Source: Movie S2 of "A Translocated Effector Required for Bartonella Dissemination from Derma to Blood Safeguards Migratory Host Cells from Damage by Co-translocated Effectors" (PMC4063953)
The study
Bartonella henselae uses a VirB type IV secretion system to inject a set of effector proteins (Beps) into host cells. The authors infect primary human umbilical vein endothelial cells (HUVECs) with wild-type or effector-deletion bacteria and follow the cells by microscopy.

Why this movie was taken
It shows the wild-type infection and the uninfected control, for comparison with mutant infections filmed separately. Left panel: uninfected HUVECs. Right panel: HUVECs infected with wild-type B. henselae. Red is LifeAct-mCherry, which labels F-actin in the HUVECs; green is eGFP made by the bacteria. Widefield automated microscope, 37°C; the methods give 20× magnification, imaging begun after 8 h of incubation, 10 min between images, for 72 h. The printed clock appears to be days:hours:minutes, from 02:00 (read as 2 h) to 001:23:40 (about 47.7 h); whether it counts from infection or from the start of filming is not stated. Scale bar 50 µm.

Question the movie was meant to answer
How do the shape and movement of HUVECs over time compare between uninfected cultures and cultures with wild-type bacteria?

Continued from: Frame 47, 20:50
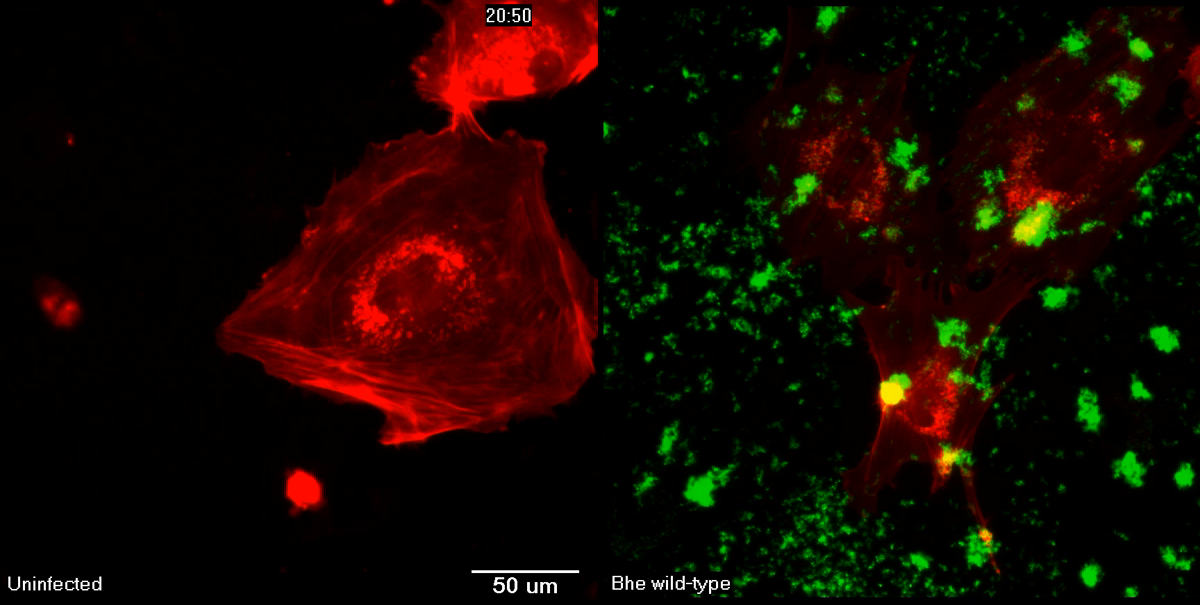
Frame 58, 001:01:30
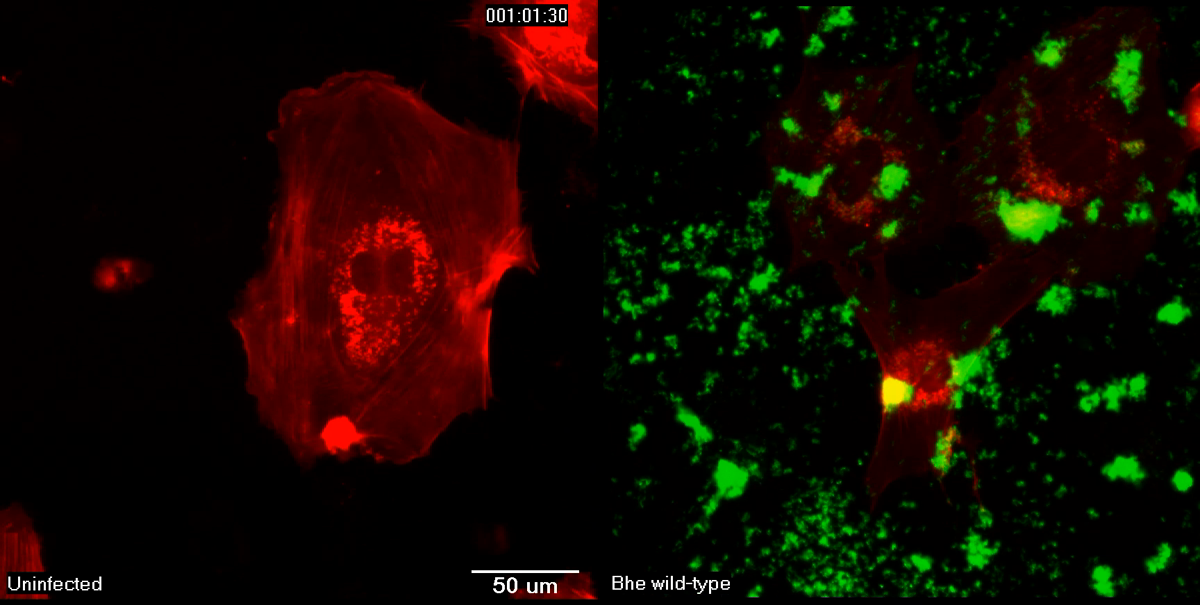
The control's central cell exchanges a triangular outline for a long axis, by relaxing one contractile edge and releasing its corners. Its lower bundle thickens by 21:40, then loosens into thin fibres as lamella spreads beyond it by 22:30. The two lateral corners draw in by about 20 µm by 23:20, and lengthwise fibres later span the cell. Fibres also converge on one flank, which by 01:30 bows around a dense actin bundle, probably anchored by adhesions. The third cell spreads onto the upper corner, then retreats, leaving tethers that dwindle to a single strand. The rounded small cell moves almost 20 µm toward the central cell before visible contact and is then carried at its edge, so a fine link may have persisted.

The control nuclei end only about 10 µm away, and the isolated infected nucleus moves about 15 µm toward its neighbours, so over this interval the cultures do not differ in nuclear travel. A gap about 45 µm wide opens mostly after 00:40 between the isolated cell and its neighbours, still bridged by arms. The isolated cell's lower tail pulls back at 21:40 and by 22:30 is a thin strand with a bright bead at its tip. Its rear therefore releases late and incompletely, though no large piece of the cell separates. Clumps beside the upper nucleus merge further, extending the gathering.

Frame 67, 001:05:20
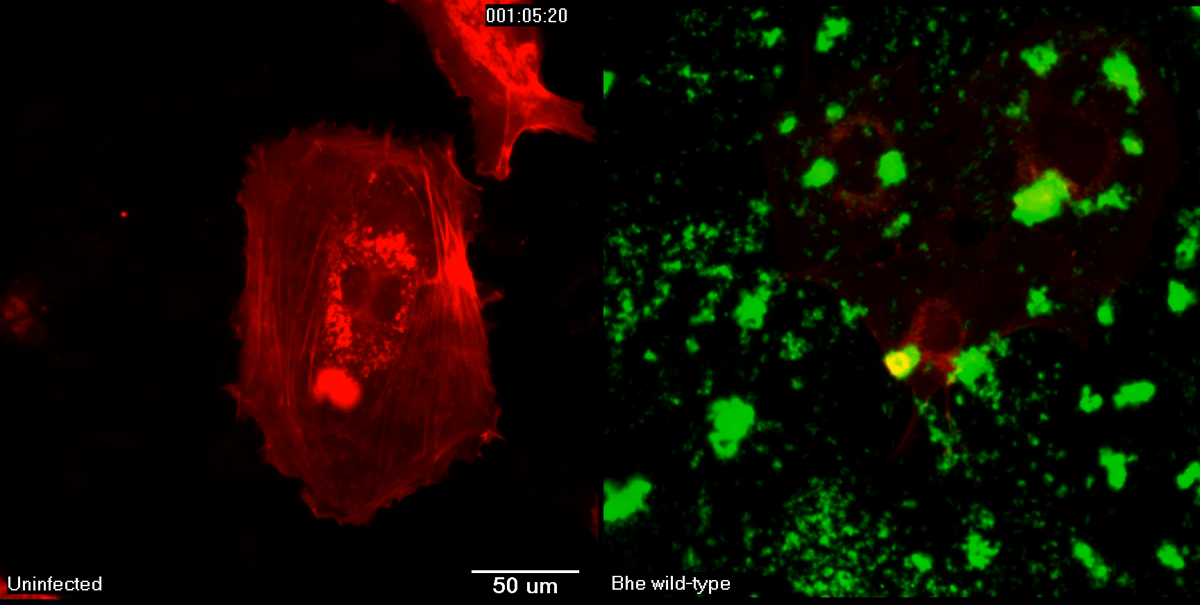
The control's central cell now crawls along its long axis, toward the side away from the third cell. Its leading margin advances about 30 µm, while the opposite end holds and then retracts roughly 20 µm, mostly after 04:20. Its flank focus disperses by 02:30, then re-forms higher up with fanning fibres, probably contracting against strong adhesions. The rounded small cell passes under or over the advancing margin and moves almost 40 µm toward the nuclei. That suggests rearward surface transport or engulfment of a dead or dying neighbour, so centripetal transport of cargo need not require infection.

The isolated infected cell also moves: after about 03:00 it withdraws its lower body, leaving thin retraction fibres, and spreads into the gap as its nucleus shifts about 25 µm toward its neighbours. Wild-type infection has therefore not blocked rear release. The older tail breaks up into a beaded, irregular strand, so release here includes shedding of small cell pieces. LifeAct appears to fade throughout this panel, with a sharp step near 03:30, but the change is so uniform that display scaling is a likelier cause than actin loss. The isolated cell's LifeAct-associated aggregate persists. Beyond the labelled cells, one stretched clump compacts as it shifts about 25 µm, consistent with a dim HUVEC carrying bacteria.

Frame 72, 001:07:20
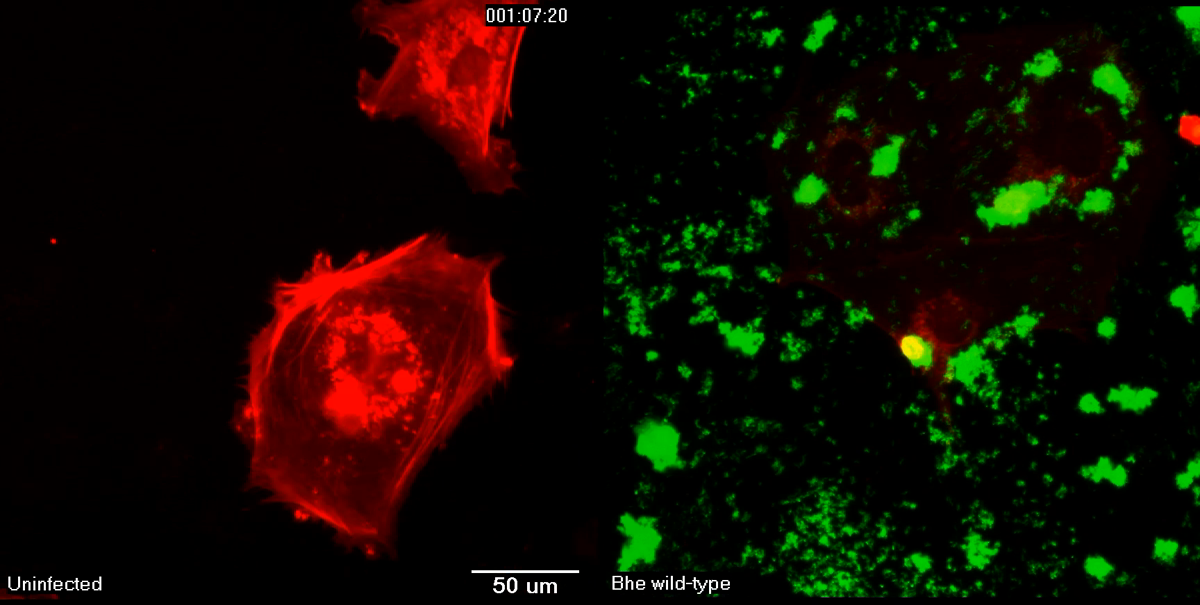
The control's central cell has now committed to rear retraction. At 05:50 the third cell touches its upper corner, and taut fibres line the linking tail until it thins to a strand at 06:50 and parts by 07:20. The third cell's freed tip then spreads a small lamella. Meanwhile the central cell's flank focus disperses, and actin thickens along the opposite flank and then the upper edge, probably contracting the rear. That edge withdraws about 50 µm, fastest after 06:50, while the nuclei shift roughly 35 µm in the same direction. The lower end narrows and advances only about 15 µm, so the cell shortens and probably thickens. The rounded small cell now abuts the crowded perinuclear puncta, extending its inward transport, although compaction contributes.

The isolated infected cell's nucleus shifts under 10 µm, with its LifeAct-associated aggregate travelling alongside and its trailing fibres shortening, so rear release continues. The small gap above it appears closed, though faint LifeAct limits certainty. A clump beyond the labelled cells moves about 35 µm, again suggesting a dim or unlabelled carrier.

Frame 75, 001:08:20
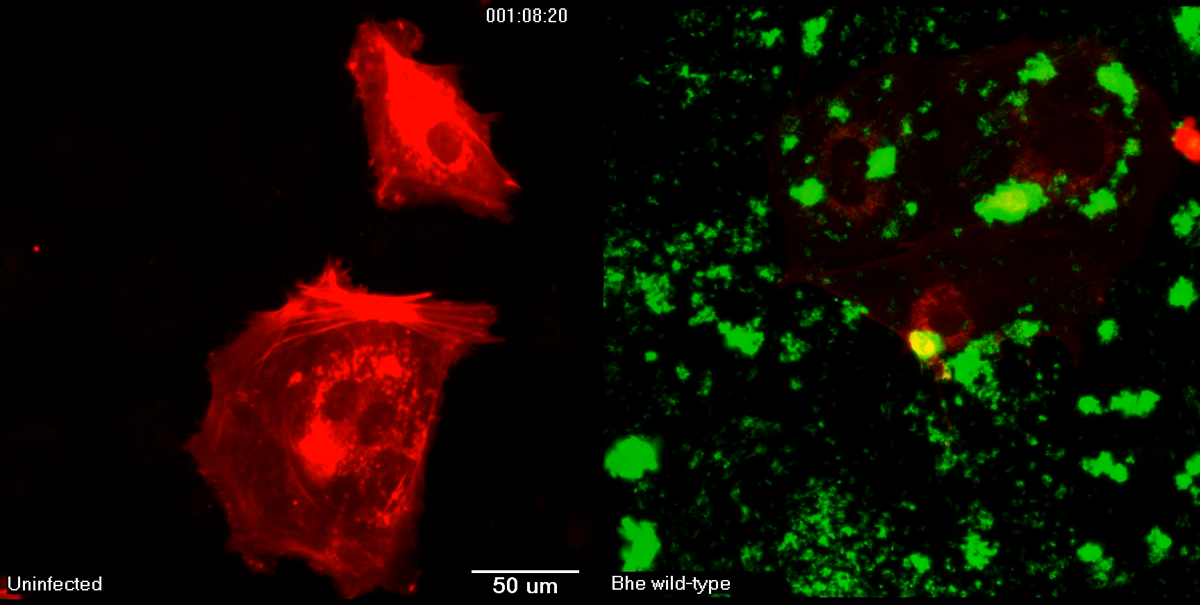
The control's central cell now converts rear contraction into whole-body movement. By 07:40 its trailing edge gathers a dense transverse actin bundle, which condenses further as that edge withdraws roughly 25 µm. Both nuclei shift about 25 µm the same way, and the narrow lower end, which had lagged, spreads into a broad margin. A sideways lamella adds about 20 µm, probably because tension there has dropped. One rear corner still holds, with fibres running into it from the bundle, so it is probably the last loaded adhesion.

The third cell moves the same way without touching it. Its nucleus shifts about 35 µm, while its front gains only some 10 µm and its rear draws in. It therefore shortens, and its brighter body probably reflects thickening.

The infected nuclei shift under about 5 µm, a clear contrast for this hour, though their crowding could also restrain them. Their margins keep similar outlines, and the isolated cell's LifeAct-associated aggregate stays beside its nucleus. A clump beyond the labelled cells drifts about 10 µm.

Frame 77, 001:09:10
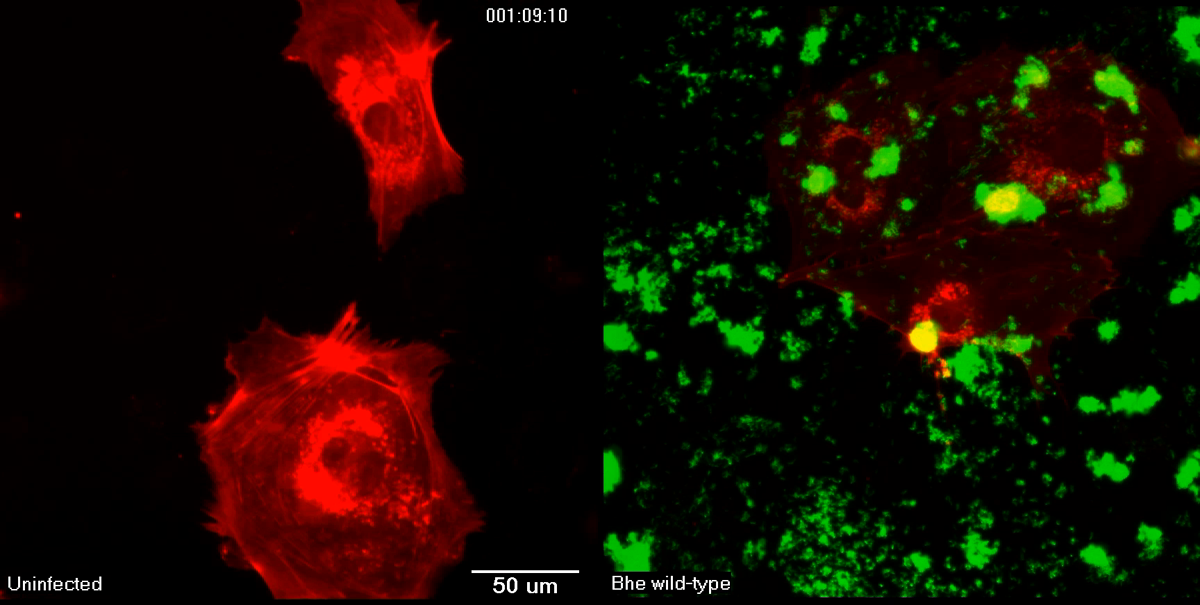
The control's central cell releases its last loaded rear adhesion. The corner into which fibres ran recoils about 40 µm by 08:50, while the transverse bundle collapses into a dense, spiky actin focus and the rear withdraws roughly 20 µm. By 09:10 the focus loosens into splayed fibres and thin lamellae spread on both sides, so contraction there is probably easing after release. The nuclei shift about 25 µm the same way and the opposite flank spreads, completing the cycle of rear release and advance.

The third cell abandons the direction it shared. It releases a side corner, spreads its far end and pushes out a pointed process about 20 µm long; its nucleus shifts roughly 30 µm sideways. Its dimmer, flatter body supports my reading of earlier thickening.

The infected nuclei shift only about 5 µm, and cell outlines persist. LifeAct nearly doubles in every infected cell between 08:20 and 08:50, just as an intensely bright, compact body about 15 µm across at the edge of the field loses its brilliance. A change this abrupt and shared points to display scaling, so the stronger overlap at aggregates does not establish new actin assembly. That bright body resembles the rounded small cell of the control, so compact remnants are not unique to either culture.

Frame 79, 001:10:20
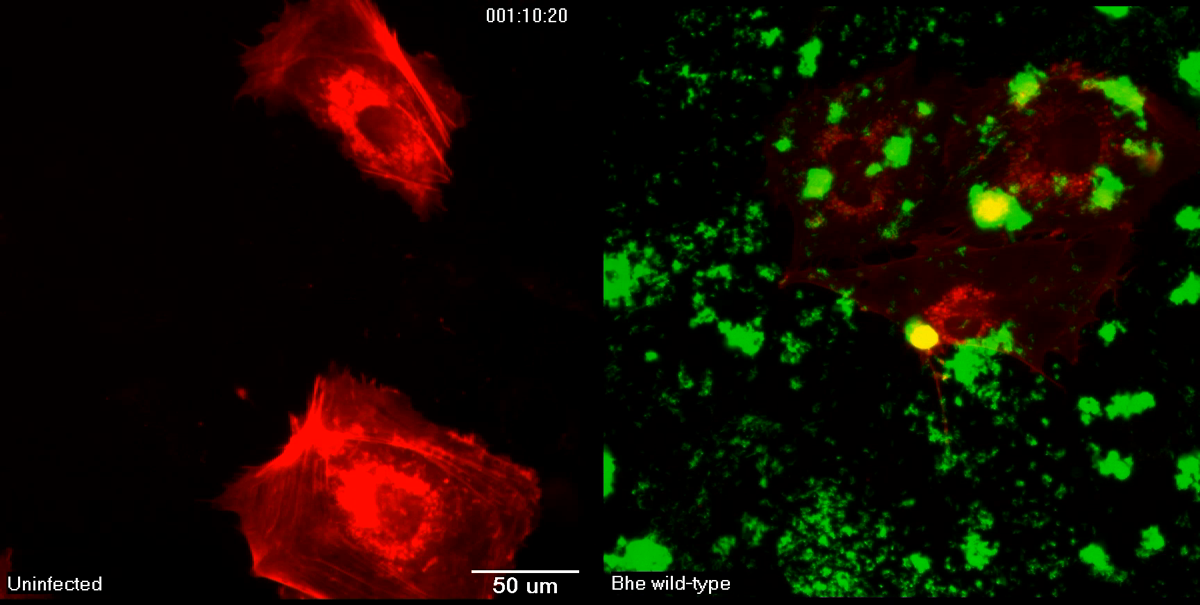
The control's central cell keeps crawling, but it is now steering by an off-centre contractile system. Its dense actin focus moves from the middle of the rear to one rear flank by 09:50 and is still dense at 10:20, so I was probably wrong that contraction there was easing. Fibres from the focus fan across the cell and run as a long arc toward the side where the margin advances about 25 µm. The focus side draws in, and the nuclei shift roughly 30 µm diagonally. By 10:20 a ragged lamella spreads beyond the arc, so this edge can protrude while the bundle behind it stays loaded.

The third cell loses its pointed process by 09:50, spreads a side lamella by about 20 µm and aligns long bundles along the opposite flank, although its nucleus hardly moves.

The infected nuclei again shift only about 5–8 µm. Narrow slits open between the isolated cell and its neighbours, so their border still gives way locally. The main LifeAct-associated aggregates persist.

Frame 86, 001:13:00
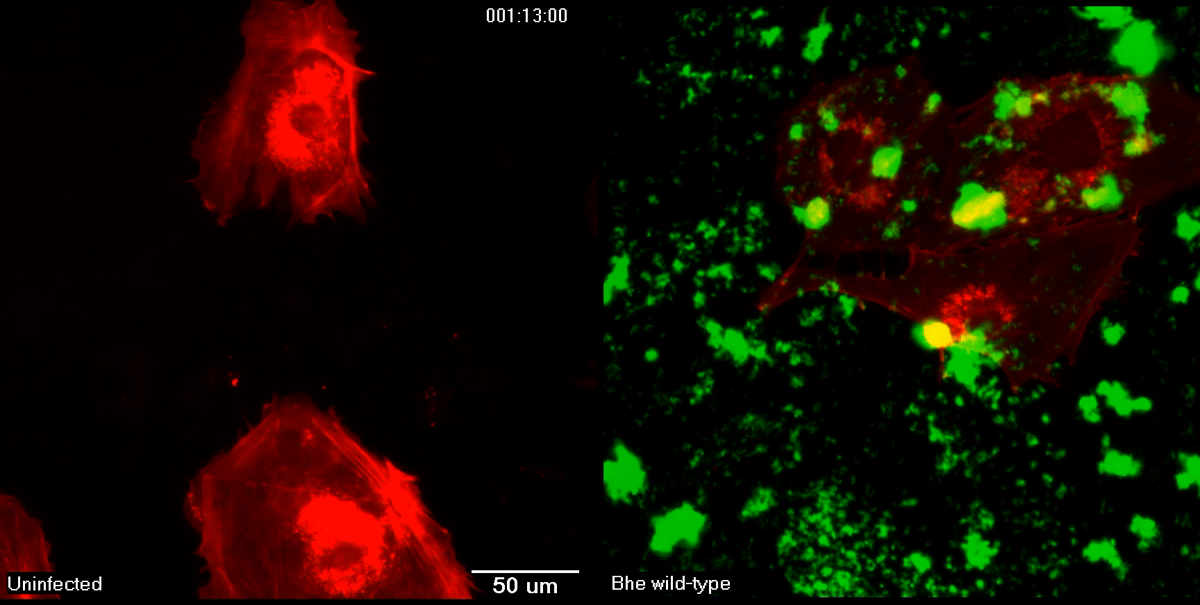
The control's central cell re-steers by moving its contractile rear from one flank to the other. Its dense actin focus is still on the original flank at 10:40, but by 11:00 fibres converge on the opposite side of the upper edge. By 11:50 that focus sits on the other flank, which then straightens along a thick bundle. The abandoned flank spreads lamella and the nuclei shift roughly 30–35 µm away from the new focus, so contraction probably defines the rear and eased tension permits a new front. The third cell draws a tapered tail by 11:50, withdraws its tip about 20 µm by 12:10, then spreads on the far side as its nucleus moves about 35 µm.

The isolated infected cell's nucleus shifts only about 5–8 µm. Slits at its upper border merge into a strand-crossed gap roughly 30 µm wide, leaving one arm pointed: edges yield without whole-body travel. The main LifeAct-associated aggregates persist, while clumps beyond labelled cells still move by about 20 µm.

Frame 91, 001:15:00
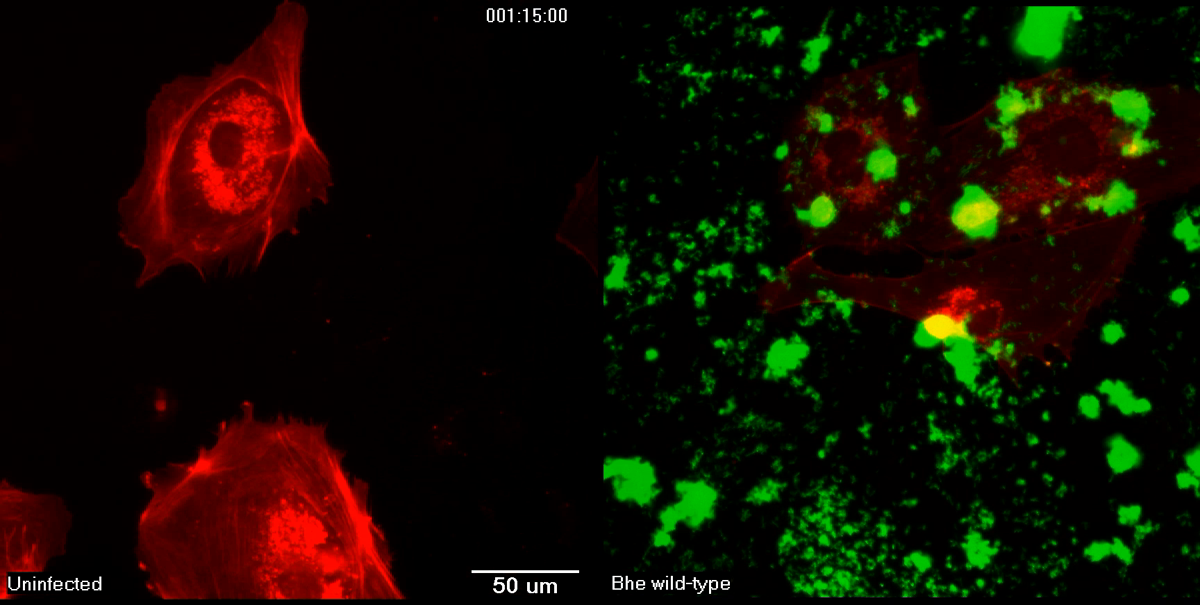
The control cells now repeat the rule from the last interval: each crawls away from its contractile flank. The central cell's dense flank focus slides rearward, then by 15:00 splays into long fibres as that flank withdraws. The opposite margin advances about 25 µm, with its nuclei following about 20 µm. Actin now gathers in that advancing margin, so new adhesions there are probably taking load. The third cell first spreads a small lamella beyond its bundled flank, but a dense focus forms at that corner by 14:10, then relocates along the flank as a long tail is drawn out. Its nucleus moves about 40 µm the other way, so the brief protrusion lost out to contraction.

The infected nuclei stay almost in place. The isolated cell's gap loses its strands and widens to about 50 µm, while its lower corner draws in slightly, so edges still release without travel. Its perinuclear puncta crowd against the bacterial aggregate, and the upper cell's aggregate rounds up, suggesting continued compaction. Clumps beyond labelled cells move 25–40 µm, so this immobility may not extend to unlabelled neighbours.

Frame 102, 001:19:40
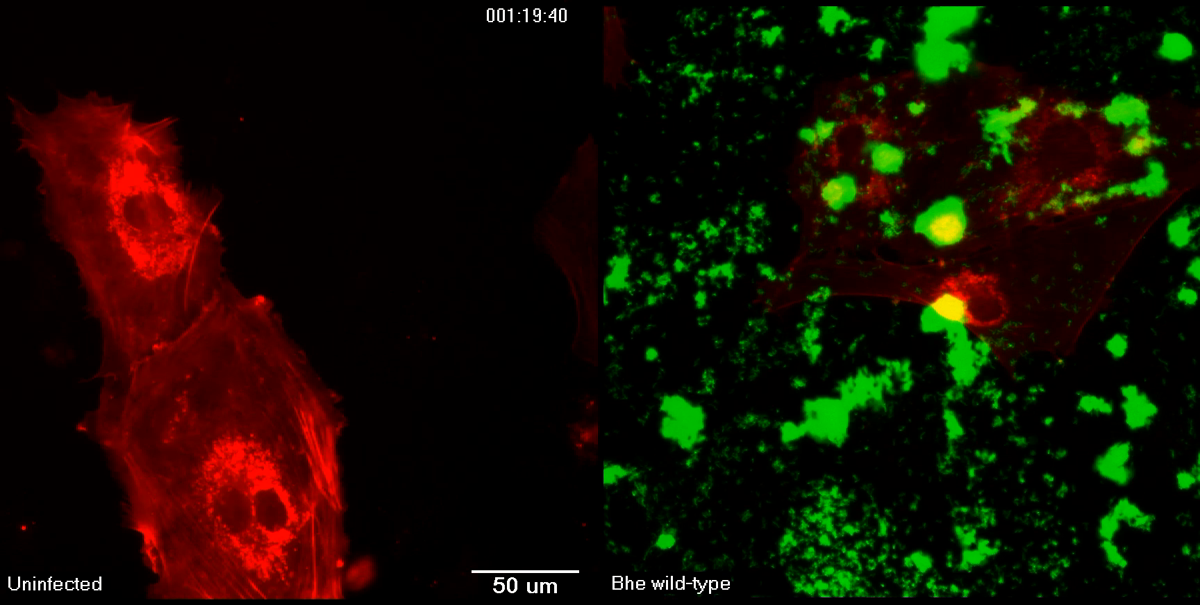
The control cells turn from avoidance to contact. The third cell (single nucleus) releases its upper tail by 15:50 and points its opposite end at the central cell; that tip spreads a small lamella by 16:30 and touches around 17:50. At 18:50 short, taut fibres cross a narrow neck, so the contact probably bears load. By 19:40 it is a border roughly 45 µm long, perhaps a young junction. Meanwhile a re-formed upper tail retracts and a sideways lamella becomes the new front, carrying the nucleus about 35 µm after 17:50. The central cell meets it partway, its nuclei moving about 20 µm.

The isolated infected cell's nucleus shifts only about 10 µm, but the roughly 50 µm gap narrows to a faint slit and its outer edge spreads, so gaps can reseal without travel. Bacteria line up along its neighbour's border, probably drawn out by moving edges. Beyond the labelled cells, one clump travels about 60 µm by 17:50 while nearby substrate bacteria stay fixed, favouring a motile unlabelled carrier over drift.

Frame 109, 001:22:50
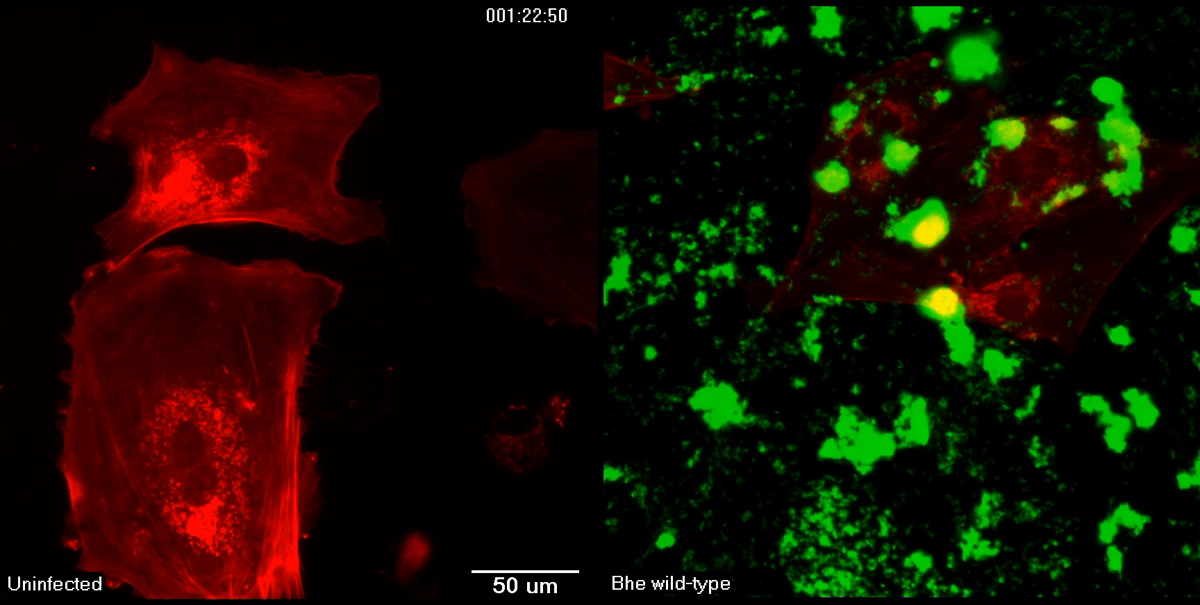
The control cells convert their new contact back into a contractile free edge. The third cell opens a sideways lamella from 20:00, while its opposite end tapers into a taut tail that retracts by 21:50. The shared border breaks up next: by 22:10 the third cell lines its facing side with an actin arc, and by 22:50 one corner tether remains. My "young junction" therefore did not mature. Its nucleus moves about 40 µm; the central cell follows, its nuclei travelling about 35 µm and turning to lie end to end. A dim neighbour also advances, showing that LifeAct levels vary without infection.

The isolated infected cell's nucleus shifts about 15 µm while its LifeAct-associated aggregate barely moves, so the two are not rigidly coupled. On its neighbour, a ragged clump rounds up and the line of bacteria shortens and breaks, extending the gathering. Another labelled cell pushes a pointed process roughly 30 µm into the field, so infection has not abolished protrusion.

